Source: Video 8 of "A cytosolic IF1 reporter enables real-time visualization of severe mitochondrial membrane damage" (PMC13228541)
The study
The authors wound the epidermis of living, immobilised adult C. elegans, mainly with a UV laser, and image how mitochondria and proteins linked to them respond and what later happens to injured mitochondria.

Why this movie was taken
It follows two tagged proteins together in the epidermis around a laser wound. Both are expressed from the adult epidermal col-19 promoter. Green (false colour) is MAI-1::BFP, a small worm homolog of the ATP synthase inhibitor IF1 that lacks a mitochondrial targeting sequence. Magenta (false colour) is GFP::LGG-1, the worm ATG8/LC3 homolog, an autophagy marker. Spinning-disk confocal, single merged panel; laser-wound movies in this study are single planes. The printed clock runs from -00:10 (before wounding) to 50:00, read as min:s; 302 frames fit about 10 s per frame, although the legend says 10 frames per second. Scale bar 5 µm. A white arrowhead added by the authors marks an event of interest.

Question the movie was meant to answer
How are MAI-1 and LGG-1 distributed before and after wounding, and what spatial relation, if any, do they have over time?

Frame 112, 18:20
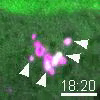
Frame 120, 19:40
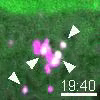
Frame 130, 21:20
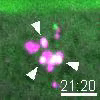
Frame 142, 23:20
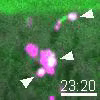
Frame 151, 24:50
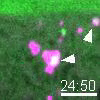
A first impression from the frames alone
The body seems to divide and export LGG-1/MAI-1 pieces only after LGG-1 has coated it. Seen: the body stays largely in one piece until about 17:10, well after LGG-1 coating at 10:00. Double-positive pieces about 1 µm across then appear beside it (17:20-18:20), the arm becomes two beads (19:40), a lobe becomes two bodies (21:10), and a rounded body leaves the cluster edge (23:20-24:10). Inference: autophagic membrane may help cut a large mitochondrion into manageable pieces, instead of enclosing it whole or waiting for prior fission. Some pieces could have come from another plane.

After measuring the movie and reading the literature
Autophagy-coated damaged mitochondrion is later seen in pieces
In one filmed wound in a living worm's skin, a damaged mitochondrion was almost fully covered by the autophagy protein LGG-1 about ten minutes before separate pieces were seen near it, but only two of six such events look like real splitting, and whether the coat causes it is untested.

The cause is untested, so that comes first. To say that autophagic membrane cuts a damaged mitochondrion, one needs the same time course without LGG-1, without DRP-1, and in three dimensions. The paper's files I could open contain none of these. What follows is one body in one wound.

A laser-hit mitochondrion in the worm's skin gathers MAI-1, then LGG-1. LGG-1 covers 12% of the MAI-1 area at 6:00, 91% at 7:40 and at least 96% soon after. Detached MAI-1 pieces are essentially absent until 17:00 and average 1.8 per frame from 17:20 to 19:00. Cover before visible separation therefore holds, in 1 of 1 case.

Two further parts of the claim weaken. The body did not stay uniform until the pieces left: MAI-1 peaks rise from about one to nearly three at 6:20-7:40, as LGG-1 arrives, and beads are visible by 10:20. That count is noisy, with two peaks once before LGG-1 and one peak again at 9:40. And most pieces are not shown to be cut off. Of six events, two balance in MAI-1 signal (19:10 and 21:10), one balances only partly (23:00), one does not (17:20), and two have no visible origin (18:10 and 19:40). The total MAI-1 signal itself swings between 18k and 33k, so movement through the plane matters. The arm at upper left is LGG-1 without much MAI-1 until 19:10; it is not a dividing mitochondrion.

Other movies cannot test the order, since none labels LGG-1. Breakup itself repeats in 1 of 2: Video 9 lobes by eye at 13-16 min and splits by about 21 min, although the automatic count misses the lobing and its first piece is unbalanced; Video 10 releases nothing in 40 min.

The paper's legend names fragmentation and fusion with LGG-1, and Fig. 7D shows the coated body at 10 min and fragments at 20 min, without discussing order in passages read. In its lgg-1 and atg-3 mutants, clump-like remnants remain at 24 h, a hint that breakup may not need LGG-1. The nearest known work I opened shows LC3-labelled damaged clusters disassembling in step with autophagy initiation in human cells. New here is only the sequence in one living worm mitochondrion.

I favour damage-driven beading with concurrent coating (about 55%, inferred). Cutting by LGG-1 membrane stands at about 15%, dispersal of separate fragments at 20%, and focus alone at 10%.

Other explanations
1) LGG-1 membrane divides the mitochondrion (first reader), about 15%. For: cover precedes separation in the single case; balanced events at 19:10 and 21:10; related ideas in print. Against: only 2 of 6 events balance; beading starts with LGG-1 arrival; no constriction resolved; no LGG-1-loss time course.

2) Cluster of already separate fragments, each coated, then dispersing, about 20%. For: the 23:00 bead was distinct from 21:10; the 21:10 lobe had two spots at 20:30. Against: mostly one smooth MAI-1 peak before 6:20, though two at frame 24.

3) Separate objects entering the plane as the explanation of all events, about 10%. For: 17:20 piece unbalanced, 18:10 and 19:40 pieces of unseen origin, MAI-1 total changing between 18k and 33k. Against: two balanced steps. For the 17:20 piece alone it is at least as likely as division.

4) Lysosomes pulling pieces off: not imaged here. Video 9 lobing begins without lysosome contact, with contact near 20 min; Video 10 shows envelopment from about 31 min without release. Not excluded for late steps.

5) Bleed-through as the explanation of the large signals: rejected, there are green-only bodies and a magenta ring with a MAI-1 dip. Not excluded for the faintest peaks.

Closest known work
NEAREST, PMC6393429 (opened in passages): in photosensitiser-damaged HeLa cells, Parkin-labelled mitochondrial clusters form at 40-50 min and disassemble into smaller pieces at 90-100 min through actomyosin, in step with autophagy initiation sites. Undisassembled clusters carry LC3B without complete engulfment. Same: LC3-family-labelled damaged bodies, downsizing coupled to autophagy. Differs: cultured cells, Parkin-dependent, clusters of prior fragments. Left as new: the sequence in a laser-hit mitochondrion in a living worm, in one filmed case.

PMC11423663 (opened in passages): yeast Atg44 fission; the authors suggest autophagosome closure may act as the constriction. Same idea as the first reader's; no such live sequence in the passages read.

PMC8384225 (opened in passages): fly neurons complete mitophagy with impaired Drp1, large mitochondria engage phagophores. No piece release in the passages read.

PMC11864704 (not opened, search listing only): stepwise delivery of mitochondrial sub-compartments.

A remembered paper on division concurrent with autophagosome formation could not be opened under two guessed ids and is an untested lead.

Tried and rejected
Repeated frames: none found. Bleed-through for the large signals: rejected. Author arrowheads: masked by shape and halo; imperfect masking next to the body could shift sums and was not measured. Every piece as a division: rejected. Arm dividing as a MAI-1 body: rejected. Video 9 as a no-LGG-1 control: rejected, LGG-1 is only unlabelled. Video 9 automatic peak count: did not detect the lobing seen by eye, so not used as support. Video 7: too short. Video 6: not analysed. The tool budget is spent, so no further test could be run.

